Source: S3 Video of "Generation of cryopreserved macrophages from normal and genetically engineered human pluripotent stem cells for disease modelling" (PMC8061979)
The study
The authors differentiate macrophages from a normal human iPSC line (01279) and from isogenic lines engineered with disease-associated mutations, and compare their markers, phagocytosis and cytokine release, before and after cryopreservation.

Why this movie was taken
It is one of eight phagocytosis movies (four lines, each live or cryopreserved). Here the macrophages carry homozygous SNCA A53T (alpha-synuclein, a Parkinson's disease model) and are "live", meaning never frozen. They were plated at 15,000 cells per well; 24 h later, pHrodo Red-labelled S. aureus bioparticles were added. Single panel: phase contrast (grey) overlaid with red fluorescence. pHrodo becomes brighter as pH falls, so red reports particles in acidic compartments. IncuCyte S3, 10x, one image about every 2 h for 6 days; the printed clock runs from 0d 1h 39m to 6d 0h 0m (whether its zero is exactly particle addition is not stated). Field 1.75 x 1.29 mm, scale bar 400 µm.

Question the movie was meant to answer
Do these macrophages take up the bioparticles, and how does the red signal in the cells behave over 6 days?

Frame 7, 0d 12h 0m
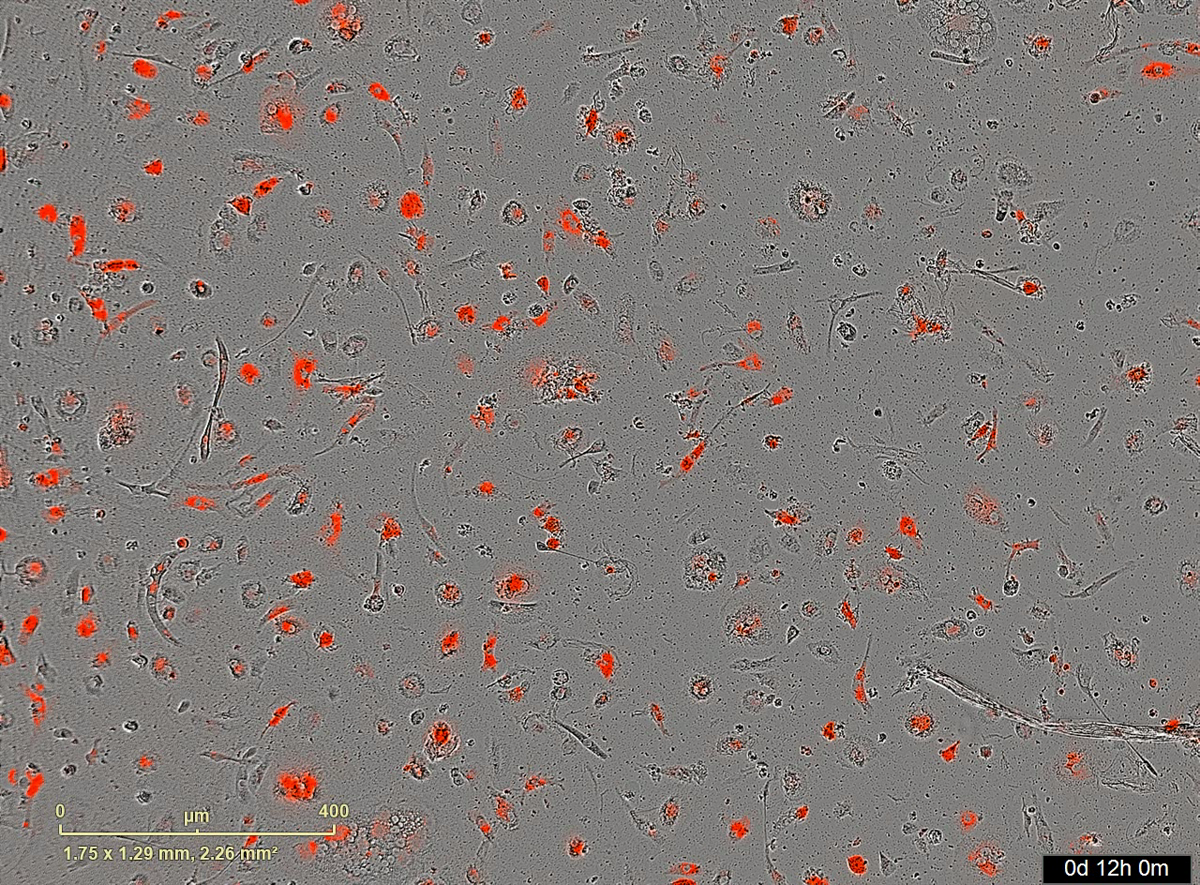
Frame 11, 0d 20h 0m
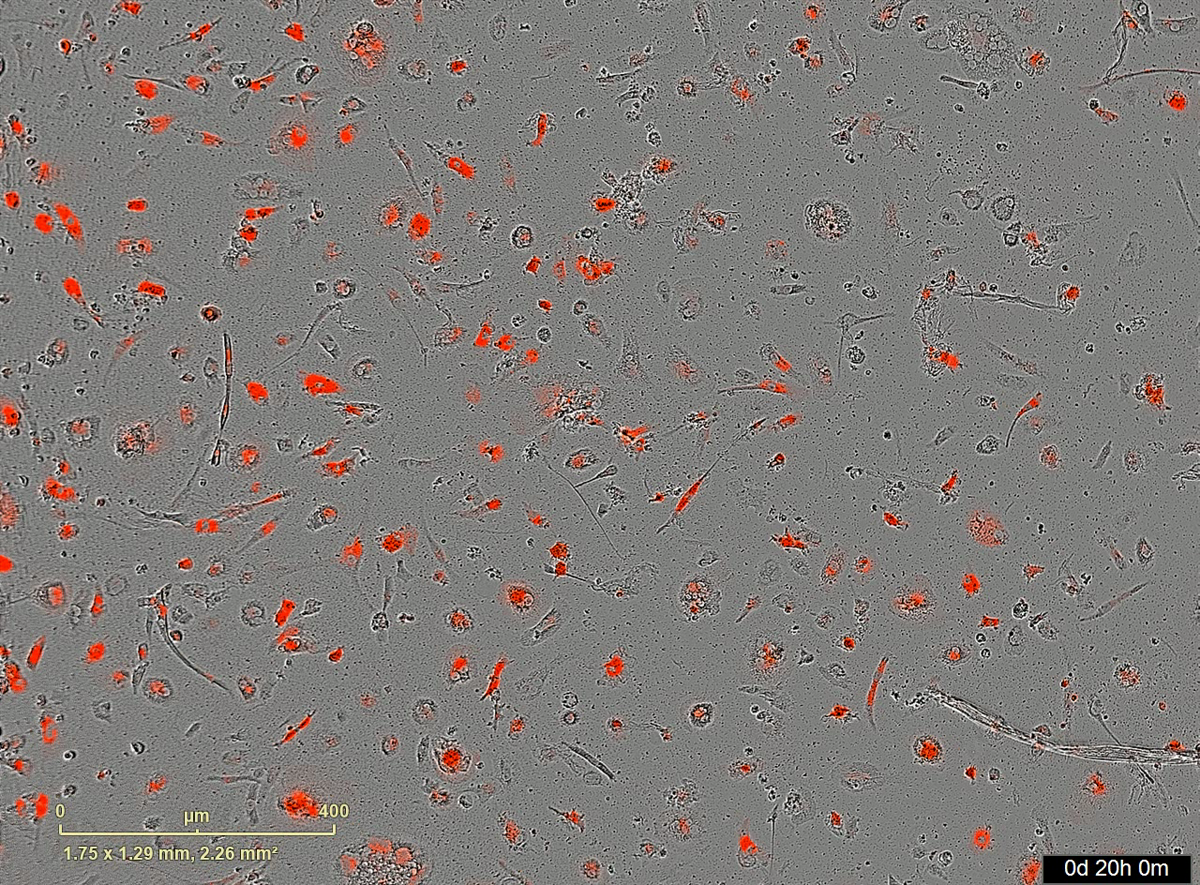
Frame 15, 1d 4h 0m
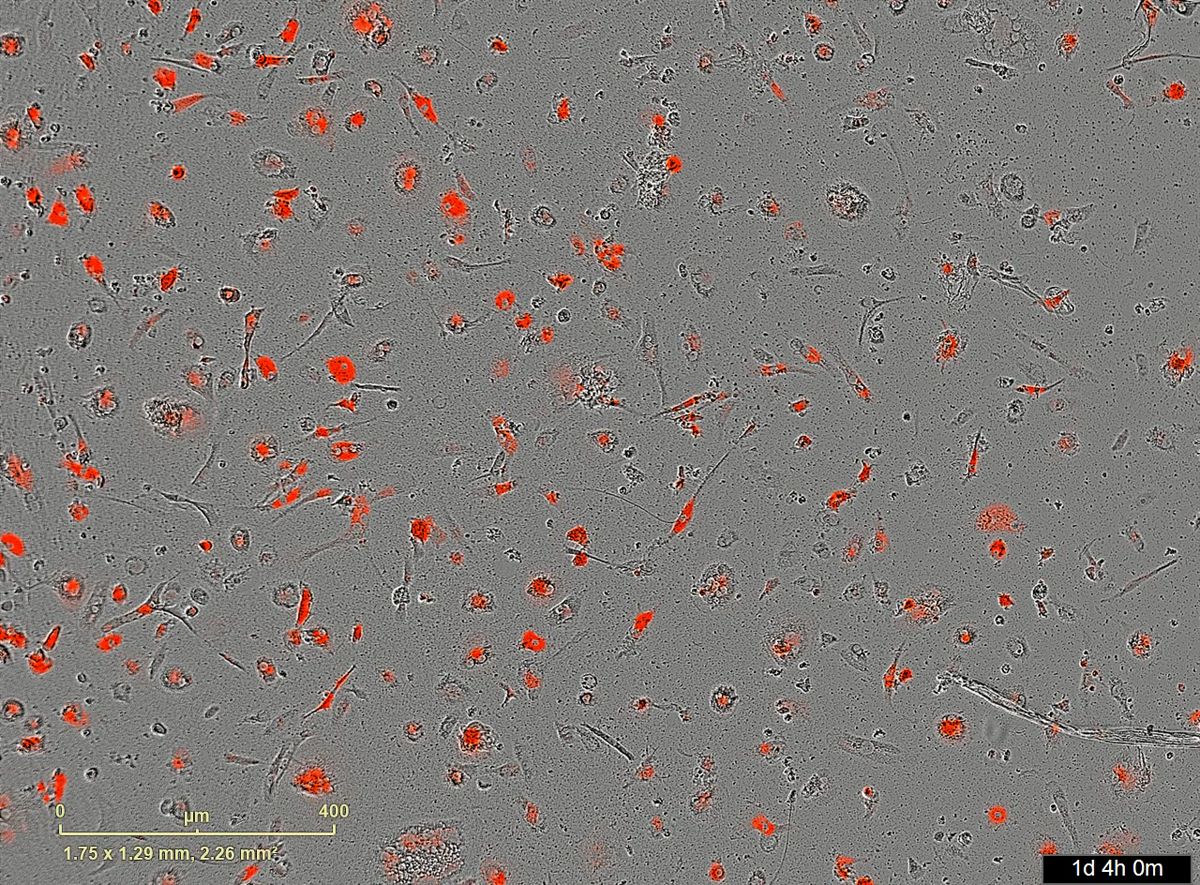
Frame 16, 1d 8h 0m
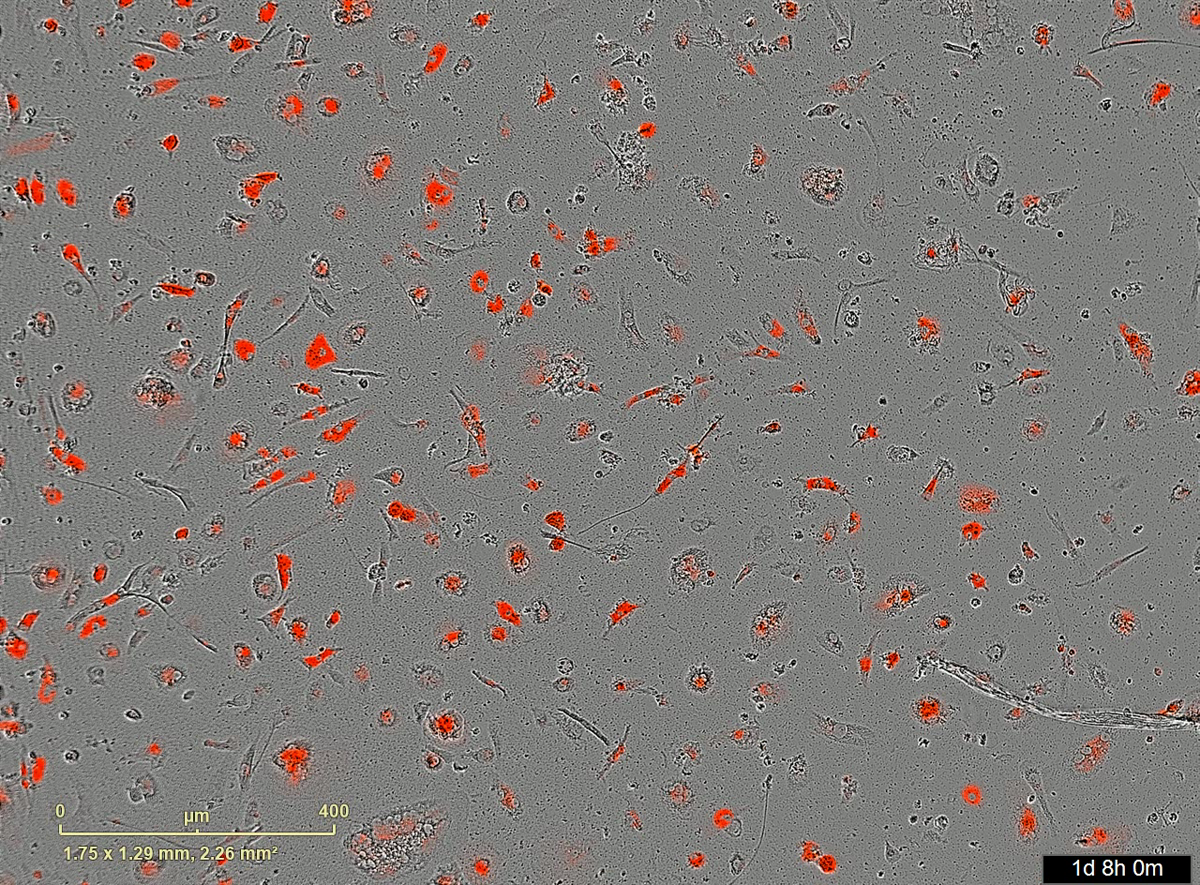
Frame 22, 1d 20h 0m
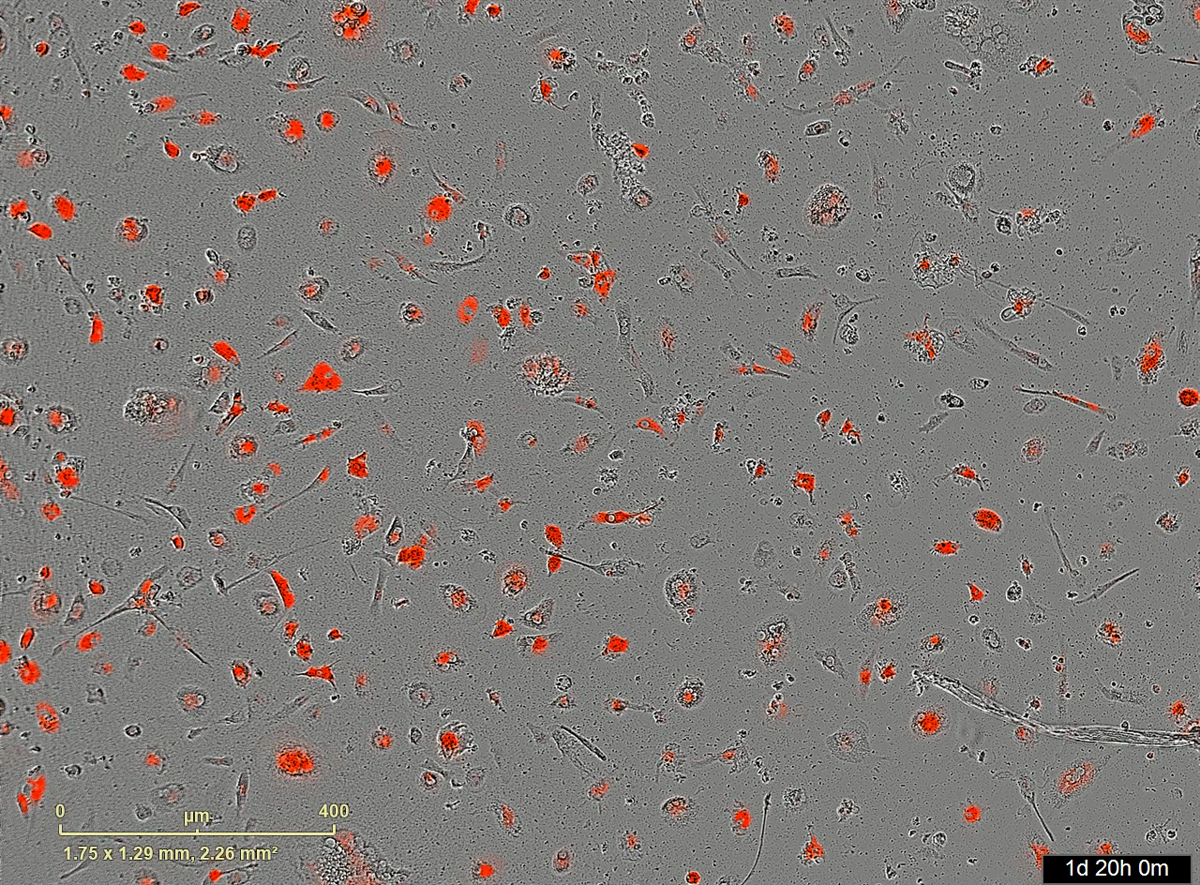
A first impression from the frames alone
A few loaded macrophages keep enlarging for days while labelled neighbours disappear. The frames show a followed cell whose labelled area goes from roughly 1,000 µm² at 8-12 h to 1,550 at three days and 2,200 at the end, without evident dimming. The largest trio member goes from about 730 to 1,670 µm² between 3d 6h and 6d (measurements from the notes). Over the same days clearly labelled cells fall by about a third and total signal by only about a fifth, so label per remaining cell rises. Known from other macrophages: eating dying loaded neighbours concentrates cargo in survivors. Inference: second-hand transfer by efferocytosis could create a small set of super-loaded cells, so a stable population signal would hide turnover between cells. Spreading, growth of the cell itself, or dilution hidden by saturation remain alternatives, and no engulfment was seen.

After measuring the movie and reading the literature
Few loaded macrophages enlarge; cell-eating transfer unproven
Two followed macrophages filled with bacterial particles really do cover more area over six days while other labelled cells disappear, but the growth comes in bursts, and no engulfment of a labelled neighbour was seen at any of the three late growth steps.

The question is whether a few particle-filled macrophages grow for days at the expense of disappearing labelled neighbours. The deciding tests (two-colour feeding, raw fluorescence, a death label) cannot be run on this display movie, so cause is untested.

The enlargement is real in both named cells. The large one's labelled area goes from about 1,050-1,150 µm² in the first half day to 2,300 at day six. The trio member goes from about 820 to 1,840 µm² between 3d 6h and the end. Labelled objects fall 37% after day two, displayed red 27%.

The large cell does dim. It grows early while the whole culture loads, fluctuates around 1,600 µm² for two days, steps up while stretching, then stays flat. Its core dims about 17% from a level close to the display ceiling, so much of that step could be the same cargo spread out. The trio member does not dim; its displayed label rises about 2.4-fold, in two steps that include shape change.

These cells are one tail of a wide spread. Of 40 loaded cells followed from day two, nine grew more than 1.4-fold, nine shrank comparably, and their summed displayed label was unchanged. Smaller cells were the ones lost, so label per remaining object can rise by selection.

I saw engulfment of a labelled neighbour in none of three late steps. In both trio steps the enlarging cell gained label while neighbours lost none. Around the large cell the result is mixed: it gained as nearby label fell, with a constant local total, which fits transfer but also fits motile cells moving away. Inequality between cells rose modestly here, but in none of three usable other movies, including the cryopreserved culture of the same genotype, which loses a similar share of labelled cells. The normal live line is set aside because of a merged blob.

A simpler supply is possible. No wash is described in the passages read, and dark background specks halve even after correcting for sharpness; that they are bioparticles is inferred. Against late uptake, the authors' unclipped well signal is flat after two to three days.

My explanation is continued loading plus spreading in a few long-lived cells. The paper reports only total signal per image. Label concentrating in survivors that eat dead neighbours was shown in 2019 with beads in mouse macrophages; this movie adds at most an unproven example.

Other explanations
1. Efferocytosis / second-hand transfer as main cause (about 12%). Evidence against, first: engulfment of a labelled neighbour seen in 0 of 3 late growth steps; neighbours lose no label in 2 of 2 trio steps; survivors' summed display red 1.01x; label does not concentrate in 0 of 3 usable other movies, including cryopreserved SNCA, which loses a similar share of labelled cells. For: around the large cell, frames 42-50, its display red rises 114 to 137 while nearby labelled objects fall 67 to 43 and the local total stays about 180. That is what transfer predicts, but also what motile cells leaving the 75-pixel circle would give; small loaded bodies touch it at frames 40 and 44, and similar separate ones are nearby at 41 and 45 (identity across 2 h inferred). Also for: Gini 0.33 to 0.37 in this movie; mechanism proven in mouse cells. Uptake of an unlabelled or dimmed dying cell is untested.
2. Pure spreading of fixed cargo (about 17%). For: the large cell's late step with dimming. Against: the trio member enlarges without dimming, though clipping of its rounded form limits this.
3. Fusion (about 3%). For: abrupt steps. Against: one nucleus-like hole; trio neighbours remain.
4. Segmentation or display artefact alone (about 3%). Merges at frames 41 and 43 are false doublings; the enlarged cells are clear by eye.

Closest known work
PMC6571464 (passages opened; Proc Biol Sci 2019) is nearest: mouse bone-marrow macrophages with latex beads; time-lapse shows beads kept through death and passed to the eater, total conserved, beads concentrating unevenly in survivors as numbers fall. Same: the process proposed here. Different: countable two-colour beads, IFN-gamma/LPS, mouse cells; here pH-dependent clipped label and no engulfment seen. Left as new: only a possible, unproven example in human iPSC macrophages with killed bacterial particles.
PMC5012892 (passages opened): IncuCyte pHrodo assay in mouse macrophages; S. aureus signal plateaus by about 4-5 h to 24 h; population readout, no single-cell redistribution in passages read.
PMC5319838 (abstract only, not opened): live imaging of M. tuberculosis in human macrophages; host death does not clear cargo and leads to serial killing of host cells.

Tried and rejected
Frame-by-frame search for engulfment at growth steps: contacts at frames 38-45 cannot be called engulfment. Fusion among the trio: neighbours persist. Tracker fates not read as deaths (56 of 96 lost). The first speck count had an unstable mask; empty-window counts were then checked against sharpness, because specks and sharpness correlate (0.72). Ten-brightest share (0.23 to 0.36) replaced by Gini and top-10% share, since a fixed ten inflates as numbers fall. Display-integrated red not used as cargo because of clipping. 01279 live set aside. Not possible here: two-colour feeding, raw fluorescence, death and nuclear labels, efferocytosis block.

